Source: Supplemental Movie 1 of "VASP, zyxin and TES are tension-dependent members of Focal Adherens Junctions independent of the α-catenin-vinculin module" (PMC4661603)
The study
The authors use cultured human umbilical vein endothelial cells (HUVECs) and other cell lines to ask whether the actin regulators VASP, zyxin and TES are found at cadherin-based cell-cell junctions, and whether their presence there depends on mechanical tension and on α-catenin and vinculin.

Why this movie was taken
It is one of three live recordings, one per protein, made while thrombin is added. Thrombin activates RhoA and induces actomyosin contraction in HUVECs. The cells express α-catenin-mCherry, used as a constitutive marker of the cadherin complex at cell-cell junctions, and VASP-eGFP. Left panel: α-catenin (grey). Middle: VASP (grey). Right: merge, α-catenin red and VASP green. Live wide-field imaging, 60x objective, 37 °C; images were contrast-adjusted and sharpened. The printed clock (h:min:s) runs from -00:17:30 to 00:32:00, with thrombin added at 00:00; 100 frames, so about 30 s apart. The word Thrombin is also printed before addition. No scale bar is visible.

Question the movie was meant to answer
Does the distribution of VASP relative to cell-cell junctions change after thrombin addition, and if so, when and where?

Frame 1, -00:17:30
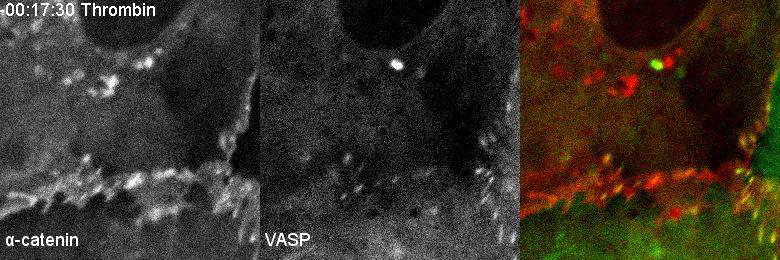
Three endothelial cells meet here and hold together through VE-cadherin, whose cytoplasmic tail binds β-catenin and, through it, α-catenin, the link to actin. From other work, pulling by myosin opens α-catenin so that vinculin can bind, and VASP promotes actin filament elongation wherever it is recruited, including focal adhesions at the cell base. Thrombin will activate RhoA and raise actomyosin pull, testing whether VASP's place at junctions depends on tension.

Before thrombin, the cells are joined but the junction is not a smooth line. α-catenin marks a broad, patchy belt between the upper and lower cells, with short oblique segments that suggest some contacts are already being pulled by attached actin bundles, probably from basal contractility. VASP is mostly diffuse in the cytoplasm. It concentrates only in small elongated spots, at the jagged part of the belt and around the three-cell corner, where several overlap α-catenin; the straighter, α-catenin-rich stretch between them has little. Spots that do not overlap could be focal adhesions, which wide-field imaging cannot exclude. The α-catenin clusters and single VASP body beside the dark oval, probably the nucleus, are likely vesicles or aggregates of expressed protein. The cells also differ in VASP-eGFP level, so comparisons should be made within a cell.

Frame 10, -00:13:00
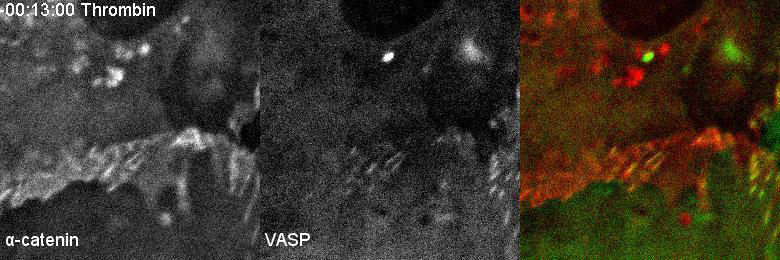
Without any thrombin yet, the endothelial junction is already remodelling within minutes. The α-catenin belt between the upper and lower cells widens into a sheet-like zone as its upper border bows into the upper cell and a bright cluster gathers at the crest. The cells are probably overlapping there and forming a cadherin plaque, as happens when lamellipodia push beneath or over a neighbour in other endothelial monolayers. Next to the three-cell corner, an α-catenin-poor notch deepens between narrowing strands of contact.

Within the belt, α-catenin resolves into parallel oblique streaks, and VASP forms matching thin streaks, while the α-catenin-rich crest holds only faint VASP. So VASP is following the streaks rather than cadherin complex abundance, consistent with recruitment where actin bundles pull, though tension is not measured. Small VASP patches also form briefly near the junction. Between the upper cell and the three-cell corner lies an area that began low in both proteins, either thin cell margin or a poorly expressing neighbour. From -14:00 to -13:00 it fills with a soft VASP patch and a weaker α-catenin haze, so a lamella or ruffle is probably spreading there. This shifting baseline means that reorganisation alone cannot be credited to thrombin later.

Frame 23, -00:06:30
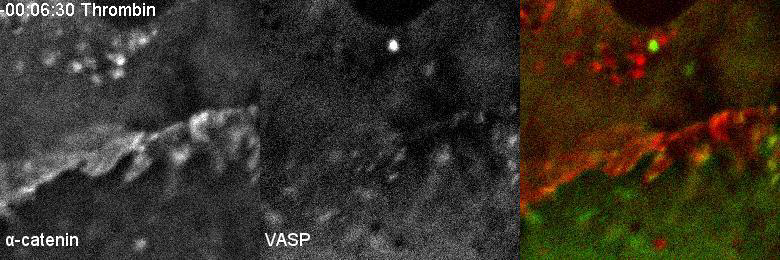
Still before thrombin, the endothelial cells convert part of their broad overlap into a narrower, more sharply defined junction. The α-catenin crest first rounds up, then over several minutes draws out into a strand continuous with a thin upper border, while α-catenin-poor gaps open beneath it. Farther along, a sheet-like overlap persists, so compaction is local. The dark gap at the three-cell corner is no longer visible, through closure or movement out of view.

VASP follows a different course. Its oblique streaks sharpen early, mostly on α-catenin streaks, then become fewer and fainter as those contacts shorten and merge. Small VASP spots appear along the compacting upper border, but the crest stays poor in VASP despite abundant α-catenin. VASP is therefore probably recruited transiently where actin bundles pull on contacts, and released as they relax or reorganise. The diffuse patch in the upper cell also fades. New VASP patches in the lower cell mostly lack α-catenin, so they could be focal adhesions or ruffles.

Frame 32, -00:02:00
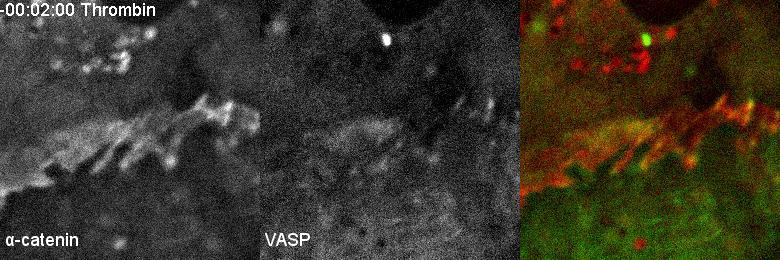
Still before thrombin, the endothelial cells partly reverse the earlier compaction and draw the junction's lower side into oblique fingers. α-catenin-poor notches deepen into the belt while α-catenin-rich contacts lengthen between them, clearest by -00:02:30. Membrane retracting between anchored contacts under actin bundle pull would produce this shape, although tension is not measured. VASP concentrates at some finger tips, as expected if bundles end there, but the signal is uneven and weakens at the end.

The rounded α-catenin crest, earlier poor in VASP, stretches into an angular corner. VASP appears on its flank and persists for minutes on a neighbouring short streak that overlaps α-catenin. This strengthens the idea that VASP follows the contact's mechanical arrangement rather than the amount of cadherin complex.

A second VASP pool appears late as a diffuse patch over the broad overlap, probably a lamellipodium or ruffle, though overlapping cell layers could add wide-field signal. Basal contractility and protrusion thus already recruit VASP to the junction locally.

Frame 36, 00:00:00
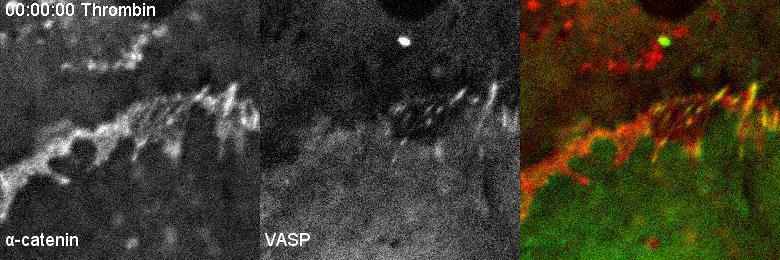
At the moment of thrombin addition, the endothelial junction shifts abruptly from broad overlap to sharply defined contacts. The preparation is gradual: over the preceding 90 s, notches on the lower side of the belt round up and widen, probably as the lower cell's edge advances or overlap is withdrawn between anchored fingers, while the diffuse VASP patch fades, consistent with a ruffle collapsing. By 00:00 the α-catenin sheet has condensed into a bright scalloped band.

VASP now forms many distinct oblique streaks where α-catenin is itself split into parallel strands, and along upright contacts near the former angular corner. The condensed scalloped band stays nearly free of VASP streaks, so cadherin complex abundance still does not predict recruitment.

This resembles contraction pulling on bundle-anchored contacts, but much of the jump is probably a new focal plane: some streaks were already present, α-catenin detail sharpens by about 18% in a single interval as the field shifts, and α-catenin vesicles deeper in the lower cell become clearer together with the junction. Because refocusing would also last, persistence of the streaks cannot settle this; a further rise in VASP at steady focus would.

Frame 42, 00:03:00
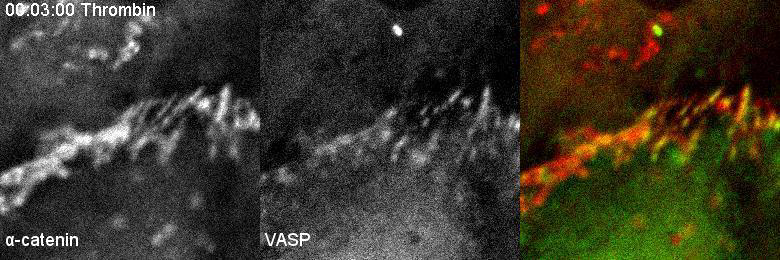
Within 30 s of thrombin addition, the endothelial cells begin recruiting VASP to the condensed α-catenin band that had held little of it. A small VASP patch appears at 00:30, extends along the band over the next two minutes, and by 03:00 is a row of patches overlapping α-catenin, weaker toward the far end. VASP over α-catenin-rich contacts rises by about half between 00:00 and 03:00 while α-catenin detail stays equally sharp, so this continued gain is not the refocusing suspected at 00:00. Because the band was already rich in α-catenin, the complex has probably changed state: RhoA-driven myosin pull could expose α-catenin's vinculin site, although neither force nor vinculin is seen.

The oblique VASP streaks persist, and more appear on the lower cell's fingers after about 02:00. Meanwhile the scallops become shallower, the long α-catenin spur shortens to a stub, and the band roughens, consistent with contraction remodelling the contact.

The cell margin beyond the upright contacts also withdraws. Cytoplasmic VASP there falls almost to nothing and α-catenin to about a third by 03:00, and the lower cell's flank dims. A lamella has probably retracted, as thrombin suppresses lamellipodia in other endothelial monolayers (PMC4320108), perhaps leaving a gap or a thin, poorly expressing neighbour. The main junction still holds, but this corner was also dark at the start of the recording. VASP in the lower cell brightens away from the junction, perhaps because contraction thickens the cell. A thrombin effect is now likely, though the baseline was unstable.

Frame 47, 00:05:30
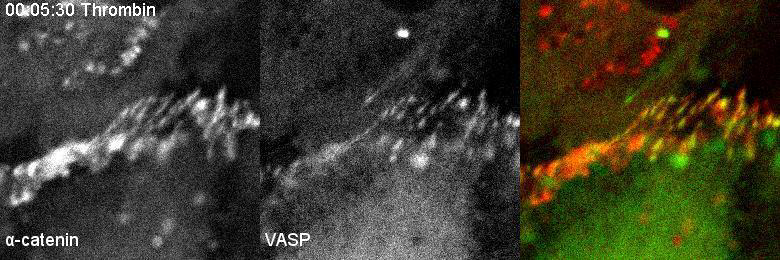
The endothelial cells now appear to be building contractile actin bundles that run into the junction, as expected once thrombin activates RhoA. From about 04:30, VASP marks an elongated spot and then faint, long parallel fibres in the upper cell. These lack matching α-catenin and run nearly parallel to the junctional streaks. They are probably stress fibres, which carry VASP in other work, and the spot may be a focal adhesion at a fibre's end.

At the junction, the VASP patches along the band give way from about 04:00 to a thin line along part of its upper border, leading into the oblique streaks. There α-catenin splits into fine strands carrying VASP, while farther along it condenses into a bright plaque with only weak VASP. VASP therefore seems to favour bundle-anchored contacts; the line could also be an actin cable along the border.

VASP persists in the streaks and the main junction stays joined, strengthening the case for a thrombin response. A strengthening, α-catenin-poor VASP spot in the lower cell is nearly round and soft, unlike the elongated junctional streaks, so a small ruffle or protrusion is at least as likely as a focal adhesion.

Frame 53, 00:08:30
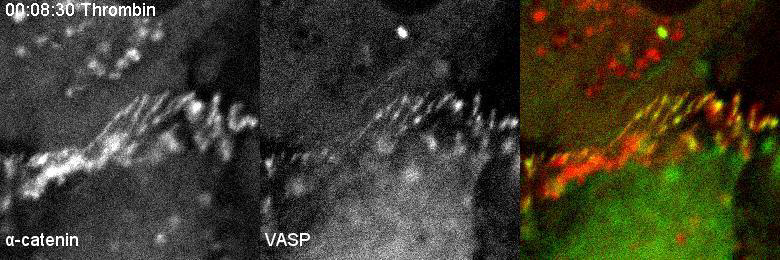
The endothelial cells are resolving their broad contact into two mechanically different parts, and VASP stays with the one that appears to be pulled. From about 07:00 the α-catenin plaque splits lengthwise into an upper row of small patches and a bright lower band, with a dimmer gap between. VASP's thin border line breaks up into a row of dots along the upper side, while the lower band, still rich in α-catenin, keeps little VASP. The upper contacts are probably where actin bundles insert; the band may be overlapping membrane under less load.

The oblique α-catenin strands become thinner and longer, reaching back to the band by 08:30, and VASP persists along them as separate segments, as expected for contacts stretched by actomyosin.

The upper cell keeps its VASP-bearing fibres: the elongated spot draws out into a thin, straight fibre that is clear at 07:30 to 08:30 and runs nearly parallel to the oblique strands. The cell is therefore probably maintaining a contractile bundle directed toward the strained contacts. The lower cell's VASP spot becomes more diffuse, and another soft patch arises from about 06:30 near the band, more like ruffles than stable adhesions. No clear gap has opened across the main junction.

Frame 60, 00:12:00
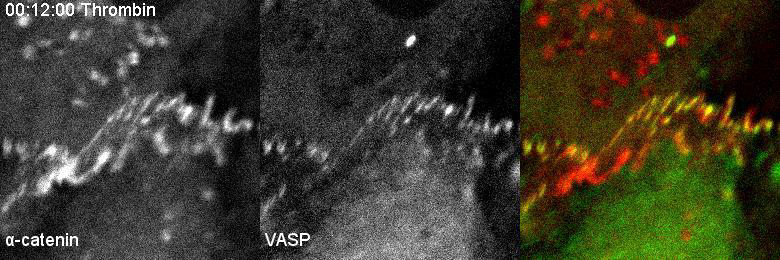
The endothelial cells keep breaking their broad contact into separate, probably tension-bearing strands, and VASP spreads to new ones. From about 09:30 the α-catenin plaque narrows and its far end pulls back. Its other end thins into a hooked arm, separated by a widening α-catenin-poor space from the long oblique strand. That strand straightens and carries VASP back toward the plaque, as expected for a contact aligned with an actin bundle.

At the plaque's far end, VASP dots brighten on discrete α-catenin patches along the upper border. By 10:30 a new oblique α-catenin strand with VASP lies beyond the plaque, though tissue drift may have carried it into view. The compact plaque and hook still hold little VASP.

The lower cell's soft VASP patches fade by about 10:30 while junctional VASP persists, so they were probably ruffles or short-lived adhesions. A faint VASP fibre remains in the upper cell, so its bundles have not entirely gone. The α-catenin-poor spaces do not establish that the cells have separated.

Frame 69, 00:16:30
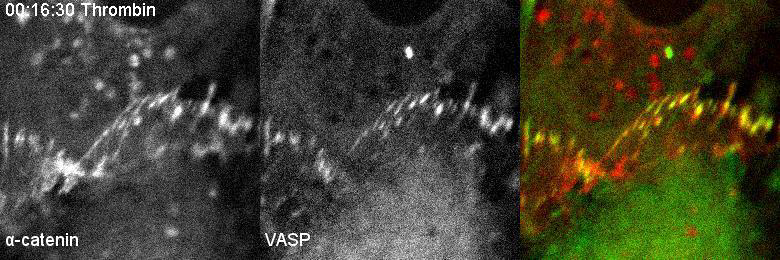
The endothelial cells are sorting their contact further, keeping the VASP-bearing strands and losing bulkier cadherin structures. The oblique α-catenin strands become thinner, straighter and more parallel and hold VASP throughout, as expected for contacts stretched along actomyosin bundles. The thick α-catenin fingers on the lower cell's side carry little VASP, and from about 13:30 they shorten and blur into faint patches. The cells are probably dispersing or withdrawing this less loaded overlap, though movement out of focus could contribute.

The hooked arm also shrinks, and by 16:30 the plaque has frayed into fine strands. VASP, previously confined to dots on its upper border, now forms short streaks partly within it. This revises the idea that the plaque simply excludes VASP: it seems to gain VASP where it splits into strands. The oblique strand beyond the plaque, in contrast, loses definition in both proteins.

Junctional VASP has now persisted beyond 16 minutes, which favours a sustained response to thrombin. Spaces between upright contacts look darker, but the strands still bridge the cells.

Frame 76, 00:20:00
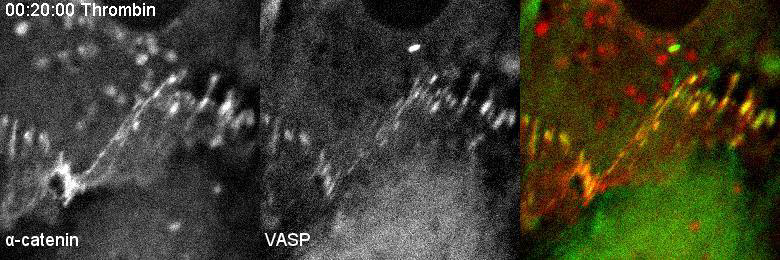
The endothelial cells are pulling their oblique contacts into one long, nearly straight strand, while VASP redistributes within it. The short parallel α-catenin segments line up and appear to join from about 17:30. VASP, strong in separate segments at first, reaches faintly toward the plaque by 18:30. By 20:00 it has fallen to about half midway along the strand, where α-catenin drops less, while the strand's upper end and the neighbouring upright contacts keep theirs, so bleaching alone is unlikely. The middle may carry less load, or its actin may now run along the contact rather than end in it.

By 18:30 a rounded hole low in both proteins is distinct within the plaque. It is ringed by α-catenin, with VASP on one flank. This may be a small intercellular gap held by tensed contacts, but membrane edges are not labelled.

Beneath the strand, the remaining fingers give way to a hazy α-catenin sheet, probably renewed overlap. Beyond the upright contacts, the area that had lost both proteins soon after thrombin refills from about 17:00, led by soft VASP patches with weaker α-catenin. A lamella or ruffle is probably advancing there, so protrusion returns alongside contraction.

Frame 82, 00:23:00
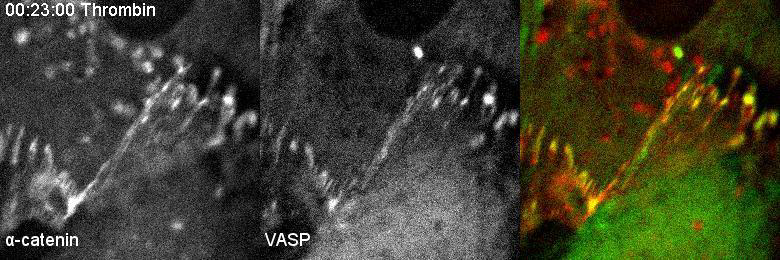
The lower endothelial cell assembles a VASP-rich structure beside the long oblique strand and brings it toward the contact. A VASP spot appears on the lower cell's side of the strand's middle by 20:30, grows into a patch by 21:00, and extends into a nearly continuous line by 22:00 to 23:00. It starts clearly off the α-catenin strand and moves closer as it lengthens, so it is more likely a brief protrusion or actin cable of the lower cell meeting the contact than VASP joining pulled cadherin complexes directly.

The lower α-catenin arm swings upward from the plaque and merges with the strand by 23:00. The lower cell's cytoplasmic VASP also approaches this corner as the dark space there narrows, so its edge is probably advancing and the contact zippering together.

Around the plaque's hole, α-catenin condenses into a bright wedge at the strand's base, where VASP rises by about a third, while the opposite rim becomes hazy with short VASP-bearing streaks. The hole is less distinct by 23:00, but closure is not certain. VASP also intensifies at one upright contact, suggesting continuing local tension.

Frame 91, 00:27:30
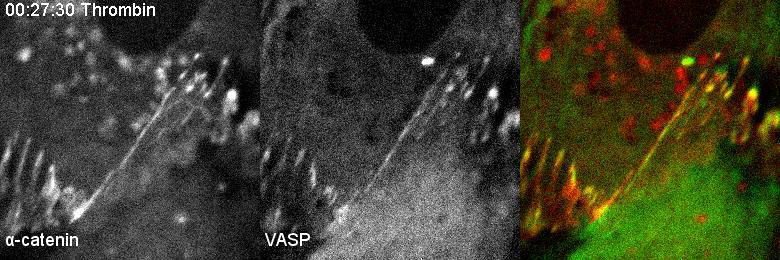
The endothelial cells keep their contact under what is probably sustained tension, straightening the long strand into a thin, taut line. The separate α-catenin strands along it draw together, clearest by 26:30 to 27:30, and the VASP band that had formed on the lower cell's side narrows and comes to lie almost directly on the α-catenin. The broad patch was therefore transient, perhaps a brief protrusion, while VASP remains along the contact, as expected if actin now runs parallel to it.

Beyond the plaque, the parallel α-catenin strands lengthen and sharpen, with VASP concentrated at discrete segments, probably where actin bundles insert. Faint VASP fibres without matching α-catenin also show in the upper cell, away from the strand, suggesting that stress fibres persist or form elsewhere in it.

The plaque's hole, partly filled at 23:00, becomes distinct again and stays so through 27:00; by 27:30 its centre brightens and the α-catenin rim collapses, though a VASP-poor spot remains. Such opening and filling fits a small gap that the cells are repeatedly trying to cover. VASP at the strand's base stays nearly constant. Upright contacts retain VASP, still showing no general recovery from thrombin.

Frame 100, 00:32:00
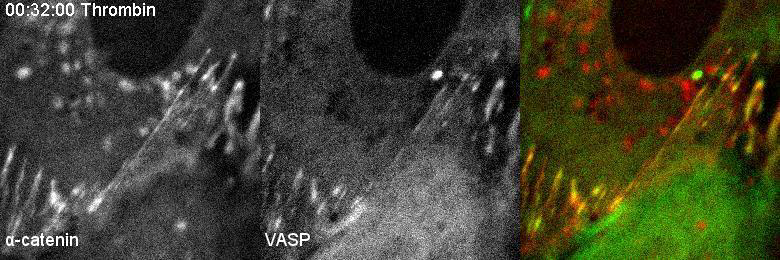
The endothelial cells lose VASP most along the middle of their long strand while keeping it on other contacts, so the junction is still not recovering as a whole. From about 29:30 VASP midway along the still straight strand falls to roughly half, but α-catenin there thins as well, and VASP on the upright contacts and on the strands beyond the plaque drops by about a fifth. The strand may be losing adhesion complexes and actin together, or slight defocus and bleaching may be fading everything. A selective release of load is therefore only possible, not shown.

The upright contacts lengthen into thinner strands and keep VASP along them, as do the parallel strands beyond the plaque, consistent with continuing pull by actin bundles.

At the strand's base, the lower cell gathers VASP into a soft patch by 28:30, which becomes a curved band along its edge by 32:00. The band borders a rounded VASP-poor spot next to the wedge, probably what remains of the plaque's hole, and has little α-catenin. It is probably a lamellipodium or ruffle, which could be closing a small gap. Beneath the strand, hazy α-catenin forms a broad band, probably overlapping membrane.

Overall, VASP joins the condensed junction within 30 s of thrombin and persists on selected strands for 32 minutes, but the active baseline limits causal certainty.

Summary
Endothelial cells join through VE-cadherin, which α-catenin links to actin. Known work shows that myosin pull opens α-catenin for vinculin, which binds VASP, and that VASP binding to vinculin supports junctional actin assembly under force (PMC5501900). Thrombin raises this pull through RhoA.

Before thrombin, the junction was already active: a broad α-catenin belt spread into overlap (-00:13:00), partly compacted (-00:06:30) and drew into oblique fingers (-00:02:00), with VASP in scattered spots, faint streaks and diffuse patches. At 00:00 the belt condensed and oblique VASP streaks sharpened, probably helped by refocusing. VASP joined the condensed band from 00:30 and formed a row of patches by 03:00, while the cell margin beyond the upright contacts lost almost all VASP and much of its α-catenin. By 08:30 VASP lined thin, oblique α-catenin strands, while the dense plaque held little. From 16:30 to 20:00 the plaque frayed, the strands aligned into one straight contact, and soft VASP-rich protrusions refilled the emptied margin. VASP midway along the strand dimmed, a VASP band from the lower cell merged with it by 27:30, and both proteins thinned there by 32:00. The main junction never came apart, but the dark margin and a hole in the plaque from about 18:30 may be gaps. VASP showed no general recovery.

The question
Yes for the change; the cause is only likely. VASP becomes more junctional after thrombin, in discrete α-catenin strands oriented oblique or upright to the cell border rather than evenly along it. Compare -00:02:00, where VASP is mostly diffuse with few streaks, with 08:30, 20:00 and 32:00. VASP's local excess over α-catenin-rich areas roughly doubles, and its fine-scale correlation with α-catenin rises from about 0.3 to 0.4 before thrombin to almost 0.6 by 04:00, then stays near 0.55 to the end. The step at 00:00 may be largely refocusing, but the rise over the next four minutes occurs with α-catenin equally sharp or only slightly sharper. Recruitment to the condensed band starts at 00:30 and is clear by 03:00; enrichment lasts to 32:00 on selected strands. One field without a vehicle control cannot prove causation, and neither tension nor vinculin is visible. In the study's companion VASP recording, the ROCK inhibitor Y-27632 removes most junctional VASP spots within about three minutes, which supports dependence on contractility; dependence on α-catenin remains untested here.

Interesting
First, the dense α-catenin plaque holds little VASP until it frays into strands (08:30 to 16:30). Cadherin complexes may therefore need actin anchorage or load, not just abundance, to recruit VASP. I am fairly confident of the pattern, less of the cause. Imaging vinculin and F-actin, with myosin inhibition and vinculin-binding-deficient α-catenin, would test it.

Second, a VASP patch forms beside the long strand, on the lower cell's side, at 20:30 and converges onto its α-catenin by 27:30. One cell may supply an actin cable or protrusion that is then built into the contact. Confidence is moderate for the movement and low for its nature. The fading by 32:00 affects both proteins and cannot be read as lost load. Labelling F-actin in one cell only, with laser cutting and a tension sensor, would help.

Third, the margin beyond the upright contacts empties within three minutes of thrombin and refills from about 17:00, while a VASP band borders a VASP-poor hole at the strand's base by 32:00. Thrombin suppresses lamellipodia in other endothelial monolayers (PMC4320108), so protrusion may stop and then return to reseal contacts during continuing contraction. Confidence in the emptying is good, but it is low for true gaps, because a poorly expressing neighbour would look the same. A membrane label, Arp2/3 inhibition and a permeability assay could test this.

